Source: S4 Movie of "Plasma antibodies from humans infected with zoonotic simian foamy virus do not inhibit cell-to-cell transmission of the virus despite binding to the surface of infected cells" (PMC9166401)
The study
The authors study how simian foamy virus, a retrovirus passed from apes and monkeys to humans, spreads between cultured cells, and how plasma antibodies from infected people act on this. For live imaging they use a virus that makes infected cells express GFP, in two cell lines, BHK-21 and HT1080.

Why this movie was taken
It is the uninfected (mock) control for the HT1080 live-imaging series. HT1080 is a human fibrosarcoma line. Cells were seeded at 3000 per well in a 96-well plate, with no virus added, and kept in an IncuCyte. Phase contrast (grey) and green fluorescence were acquired every hour for 4 days with a 4x objective; green would report GFP from the tagged virus, which was not added here. Single panel, field 4.34 x 3.25 mm, scale bar 1.00 mm, printed clock from 0d 0h 0m to 4d 0h 0m. Playback is 4 frames per second. Hourly acquisition in this live-imaging series began within 30 min after seeding.

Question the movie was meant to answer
How do uninfected HT1080 cells look, move and cover the well over four days?

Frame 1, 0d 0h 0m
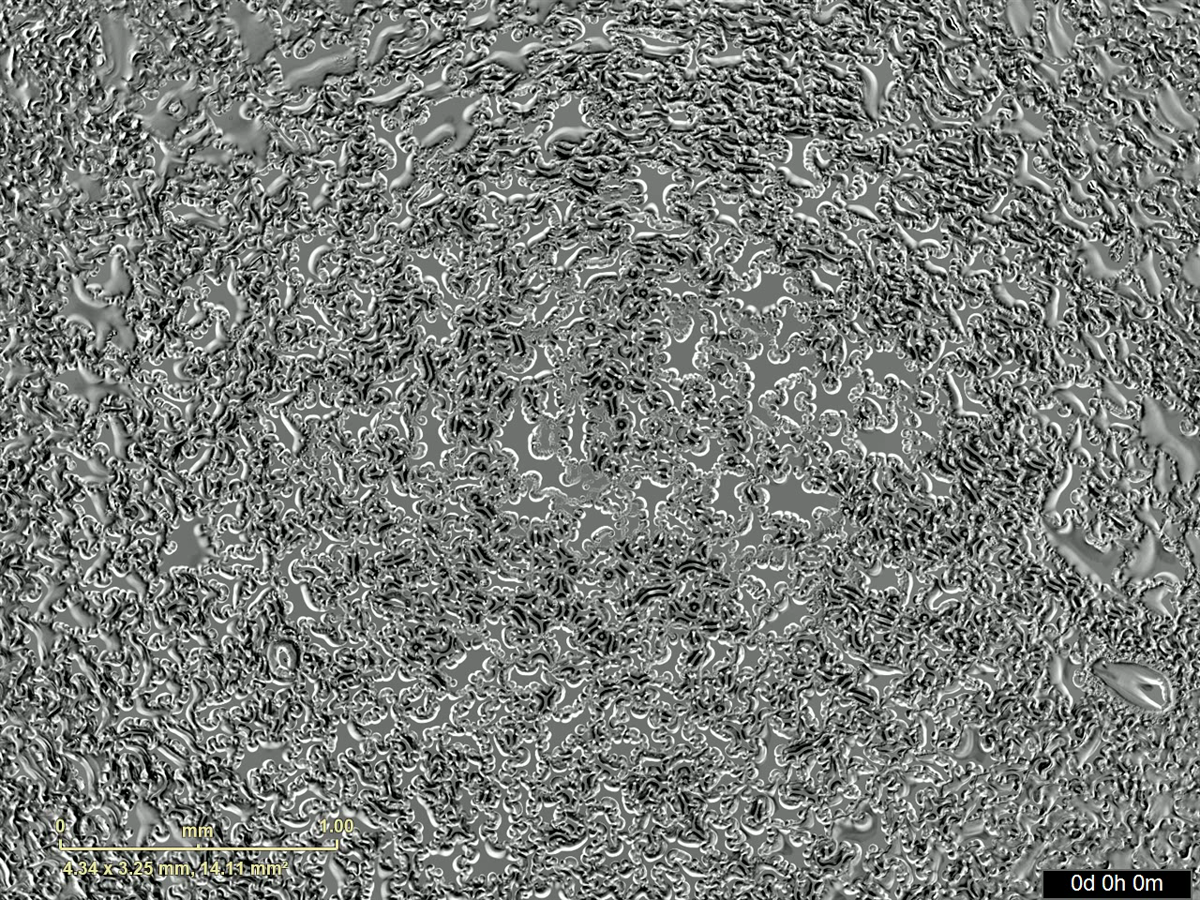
HT1080 cells are human fibrosarcoma cells, mesenchymal and highly motile. After seeding they settle as spheres, bind adsorbed matrix proteins through integrins, spread by actin-driven protrusion, then crawl and divide, in other cultures roughly once a day. They are weakly contact-inhibited, so they usually pack densely once space runs out. This well received no virus, so it defines how attachment, migration, proliferation and crowding look without infection, and how much green background the cells give by themselves. Changes in the infected wells can be judged against that baseline.

At this moment the cells should be within about half an hour of seeding, probably still rounded and only beginning to attach, but the frame cannot confirm it. About 3000 cells in a 96-well plate predicts roughly 1300 in this field, and rounded cells would cover only a few percent of it. Instead, scalloped, merging, worm-like contours fill nearly everything, with smooth patches between them, most likely condensation on the plate or lid as it warms, distorting the phase contrast. This texture should therefore not be read as a confluent layer, and cell shape, number and distribution cannot be assessed yet. No GFP signal is evident, as expected without the reporter virus.

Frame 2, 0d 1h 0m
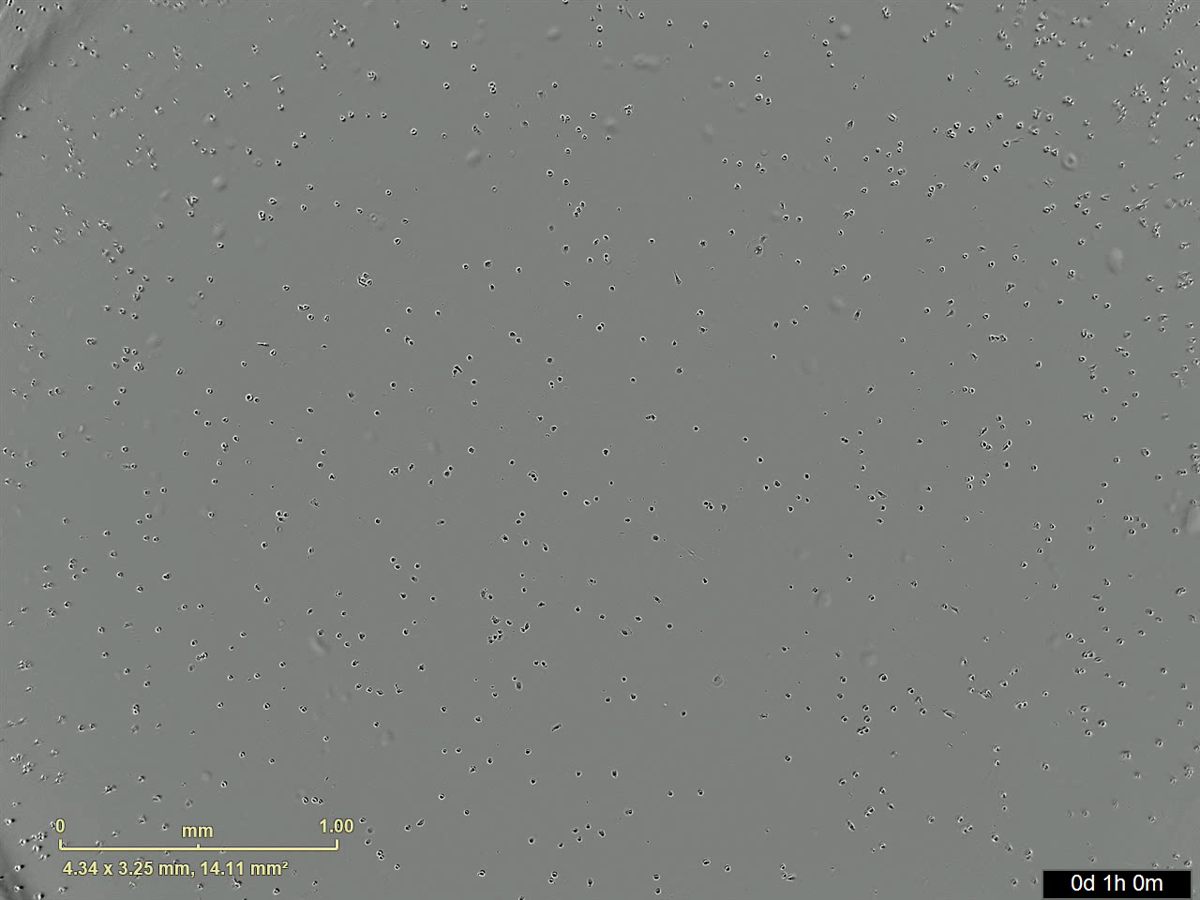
The HT1080 cells are at the start of attachment. Most are still compact and rounded, with dark centres and bright phase halos, while a few are already tapered or drawn out. In those few, integrins binding adsorbed serum proteins have probably triggered actin-driven protrusion, whereas most cells are still held round by cortical tension. An hour is typical for early spreading, and the spread in timing probably reflects when each cell landed and how well it recovered from detachment.

The cells are mostly single or in twos and threes, several hundred to about a thousand in all and covering only a few percent of the surface. The previous texture vanished within the hour, too fast for a cell layer to disappear, which supports condensation. Cells are denser toward the sides and corners than in the middle, probably because swirling medium carried them outward as they settled. Small pairs need not be divisions. There is no evident GFP signal.

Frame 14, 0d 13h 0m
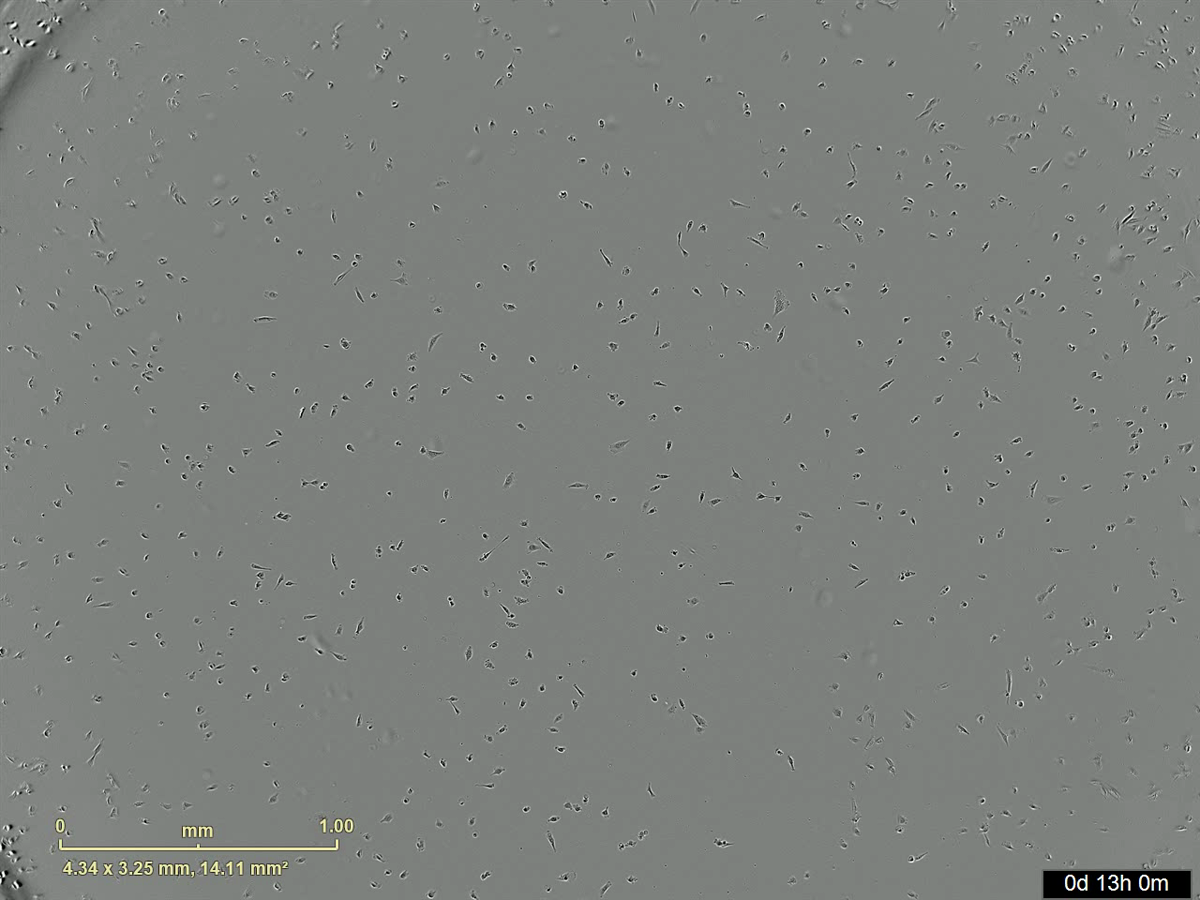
The HT1080 cells are shifting from attachment to a polarized, mesenchymal state, and doing so slowly. Through about 5 h most stay compact. Tapered cells become gradually commoner from about 7 h, and by 13 h many are spindles or triangles with processes spanning roughly 50–100 µm. Underneath, Rac-driven actin protrusion is probably extending the front while RhoA–myosin contraction pulls in the rear, with integrin adhesions giving grip.

Many cells are still compact at 13 h, so landing time alone, as I suggested earlier, cannot explain the unevenness. Slow recovery from detachment, or cycling between rounded and elongated shapes during crawling, is more likely. About half the cells can be linked from hour to hour at this low density, with steps of roughly 15–20 µm. This is a lower limit, since fast cells are lost and HT1080 speed elsewhere switches between fast and slow phases within about 100 minutes (PMC11957292). Early shifts could still be loosely attached cells drifting.

One larger, granular cell in the right interior can be followed hourly from about 3 h, drawing out to nearly 100 µm by 10 h, so an unusually large cell was already present at or soon after seeding.

Cell number has not clearly risen, as expected in a post-seeding lag, and most of the surface is bare. No GFP is evident, so elongation and scattering here occur without virus.

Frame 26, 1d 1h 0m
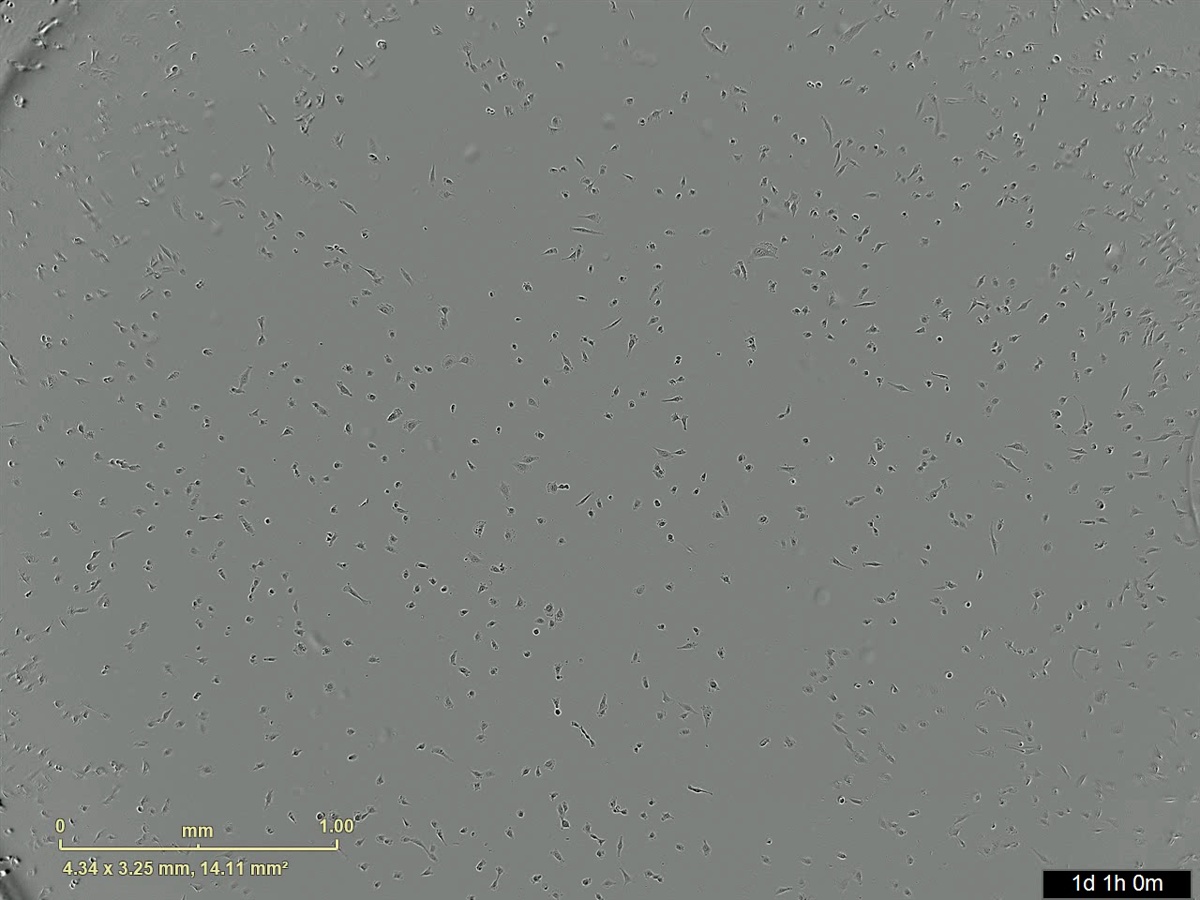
The HT1080 cells are leaving the post-seeding lag and beginning to multiply while they keep crawling. Cell number rises modestly over these 12 h, most noticeably toward the well margins, though sharper focus there could exaggerate the gain. The rise is gradual, as expected if cells enter mitosis asynchronously. A few bright, rounded cells and close pairs at 25 h could be mitotic cells or new daughters, but no single division can be followed. Migration into the field could also contribute.

More cells are now flattened, triangular or spindle-shaped, yet compact ones remain beside them, which favours cycling between shapes over slow recovery alone. Local groupings rearrange even within two hours. Because many cells are now attached and polarized, this supports active crawling over the drifting I allowed earlier. Neighbours probably form only brief contacts, since no cohesive sheet develops and most of the surface stays bare. With no evident GFP, loose pairs and clusters here are normal uninfected behaviour.

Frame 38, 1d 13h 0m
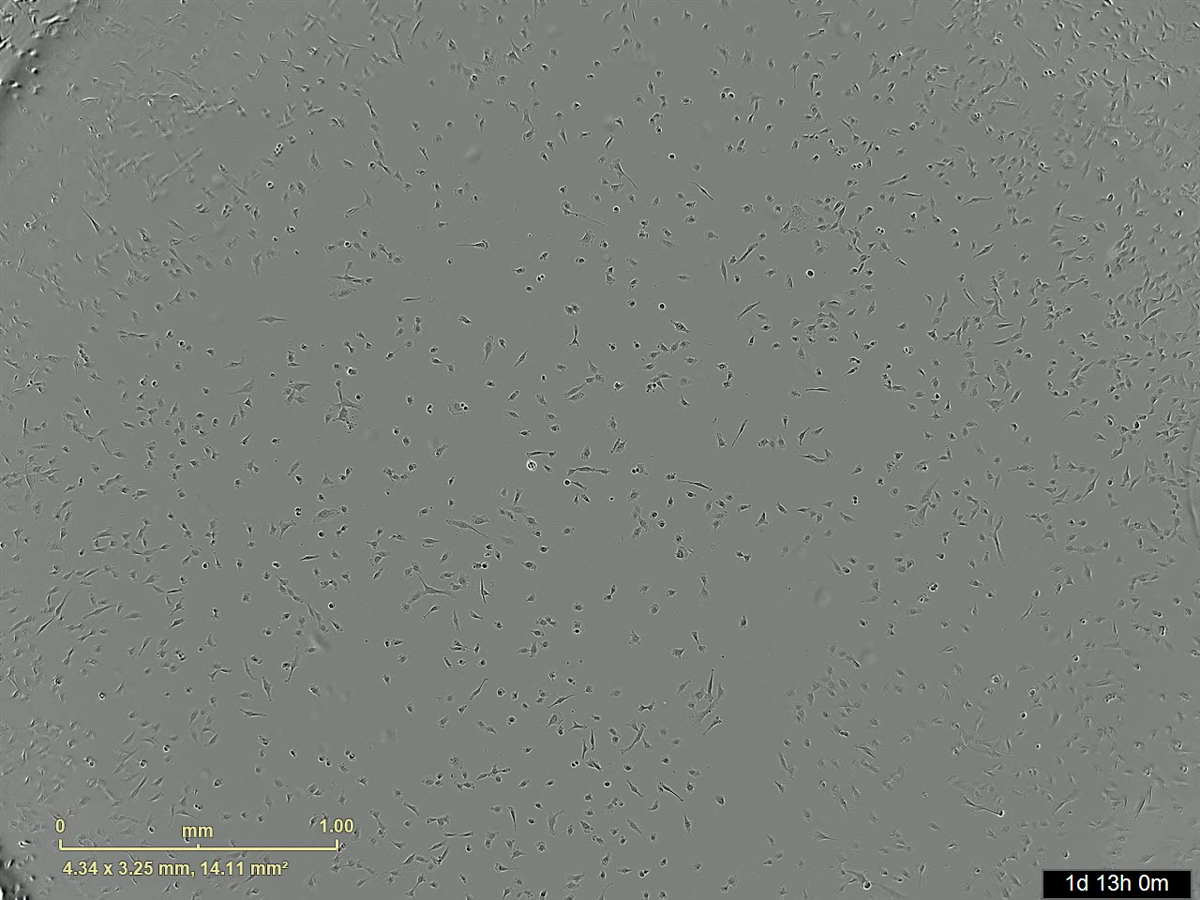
The HT1080 cells are now in sustained proliferation while migration keeps redistributing them. Density rises by a little over half in these 12 h, in the sharply focused interior as well as near the margins, so focus alone cannot explain the gain. At least one division can be followed: a flattened cell in the central field at 34 h gives way to a bright doublet at 35 h, then to two flattened daughters at 36 h that begin to separate. Rounding for mitosis and re-spreading can therefore both fit within about two hours. Other bright doublets stay rounded for several hours, so not every one is a fresh division.

Groups loosen and re-form within two hours, and spindle, triangular and compact cells still coexist, leaving much bare surface and little sign of crowding.

One broad, flat, granular cell about 100 µm across crawls as a unit through the right interior, some 400 µm toward the upper field and then over 200 µm back, often at about 50 µm per hour or more. That coherence argues for one large, motile cell rather than an overlapping cluster; polyploidy or several nuclei are possible. Near the centre at 37 h, an oversized bright ball with several dark bodies inside could be a large cell in mitosis or several cells rounded up together. Because foamy viruses can fuse cells into syncytia, occasional large cells here caution against using size alone as evidence of infection. GFP remains absent.

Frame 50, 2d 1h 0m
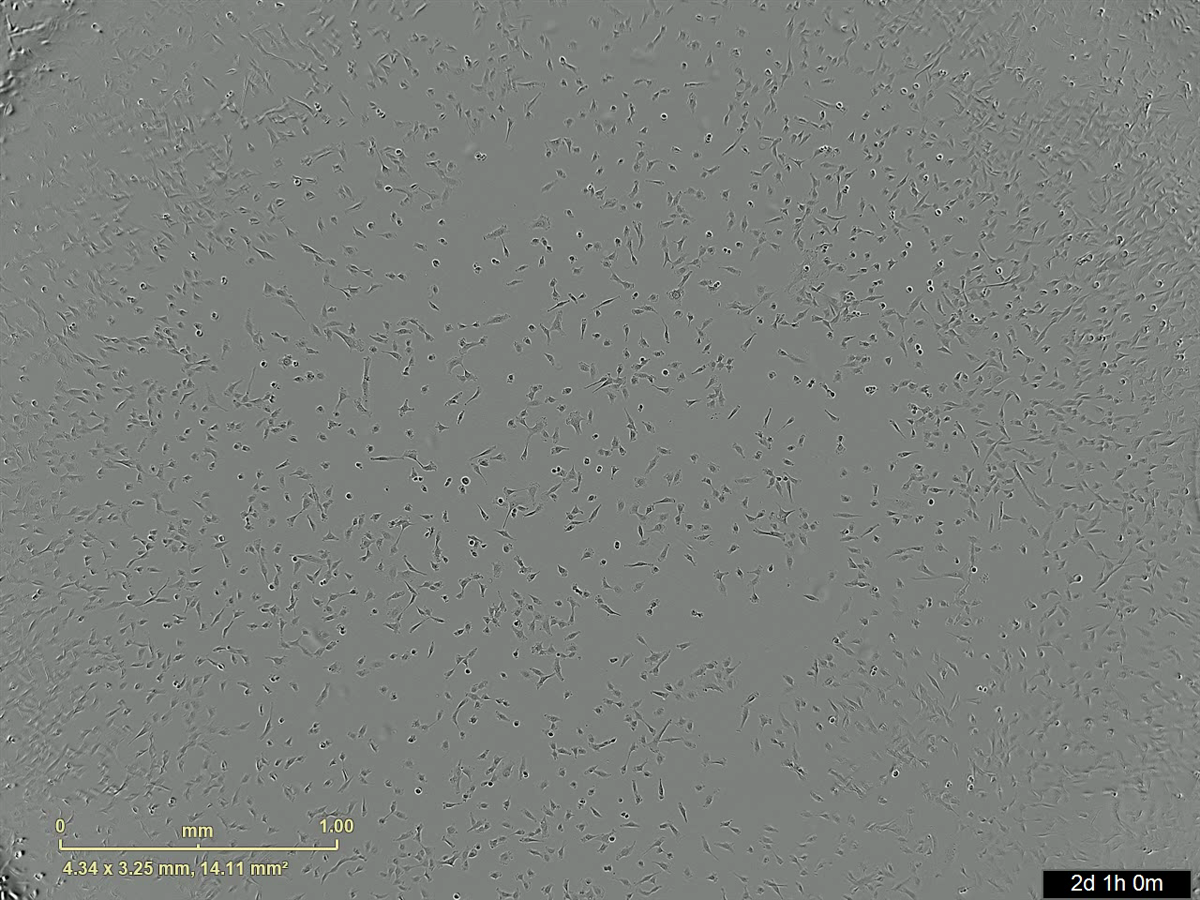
The HT1080 cells are adding more cells in this interval than in the earlier ones, as expected when a larger population divides at a similar rate: density rises about 70–75% in 12 h, at the margins and in the interior. Bright rounded cells and doublets are scattered throughout, consistent with unsynchronized mitosis, though some could be dying or detached cells. The oversized ball seen near the centre at 37 h breaks into four or five lobes at 38 h and into connected, spreading cells at 39–40 h. A multipolar division of one large cell or a rounded clump dispersing would both fit; either way, its contents were viable.

The margins, already denser after seeding, are filling first, and spindle cells there now lie roughly parallel in patches. Crowded, elongated cells probably align because collisions and limited space steer their protrusions, although uneven optics near the well wall may exaggerate the effect. Central cells still point in mixed directions and leave wide gaps, so crowding is local and migration has not evened out the seeding pattern.

In the left interior, a very long, narrow cell, a little over 200 µm, persists for at least two hours. It may be a polyploid or multinucleated cell stretched along its migration axis, or cells lying end to end. The broad granular cell in the right interior also continues, with long protrusions, and from 47 h a bright rounded cell rests on it. Without visible GFP, alignment and such large forms belong to the uninfected baseline.

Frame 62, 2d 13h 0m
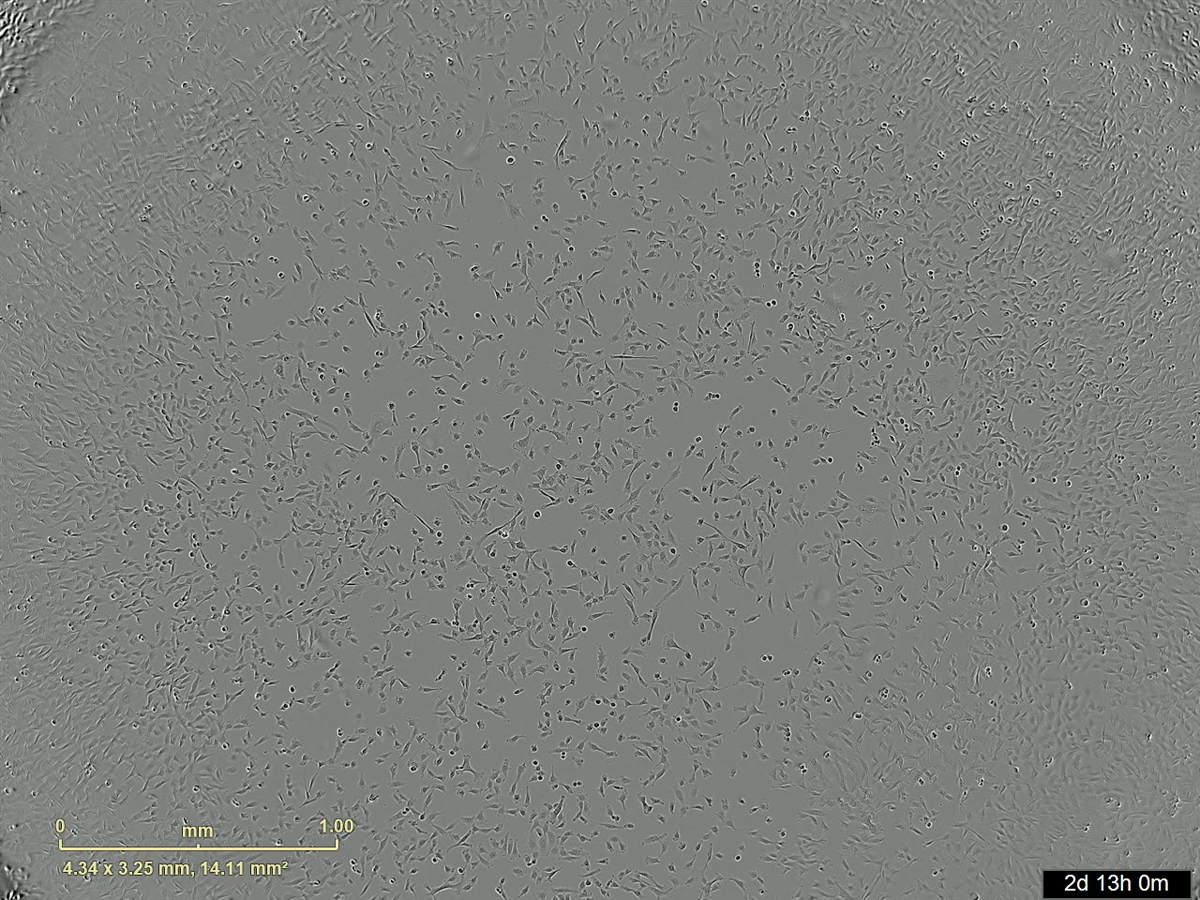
The HT1080 cells keep multiplying with little sign of contact restraint. From about 25 h to now the count in the interior has doubled roughly every 16 h, and over these 12 h density rises by about two-thirds in the centre and nearly doubles toward the sides. On the right, cells fill much of the bare ground between margin and interior, which makes the dense zone seem to widen inward. Because centre and sides grow by comparable fractions, local division on top of the uneven seeding can explain this front. Crawling may add some cells, but earlier net displacements were mostly under 100 µm in 12 h, too little to carry the margin far into the centre.

Bright rounded cells and doublets recur in both crowded and open areas. Many are probably mitotic, as expected for a transformed line with weak contact inhibition, but not all: one rounded cell stays on the broad granular cell in the right interior through most of the interval and becomes two-lobed at 58 h without spreading. Marginal cells form a nearly continuous, partly aligned layer, while central cells remain separate, mixed in direction and variable in shape.

The very long cell in the left interior is no longer identifiable, but the broad granular cell on the right can still be followed, less surely where it crosses a fixed mark on the plate. It shows no division at hourly sampling while the population around it has doubled more than twice, as a polyploid, slow-cycling cell would. GFP is still absent.

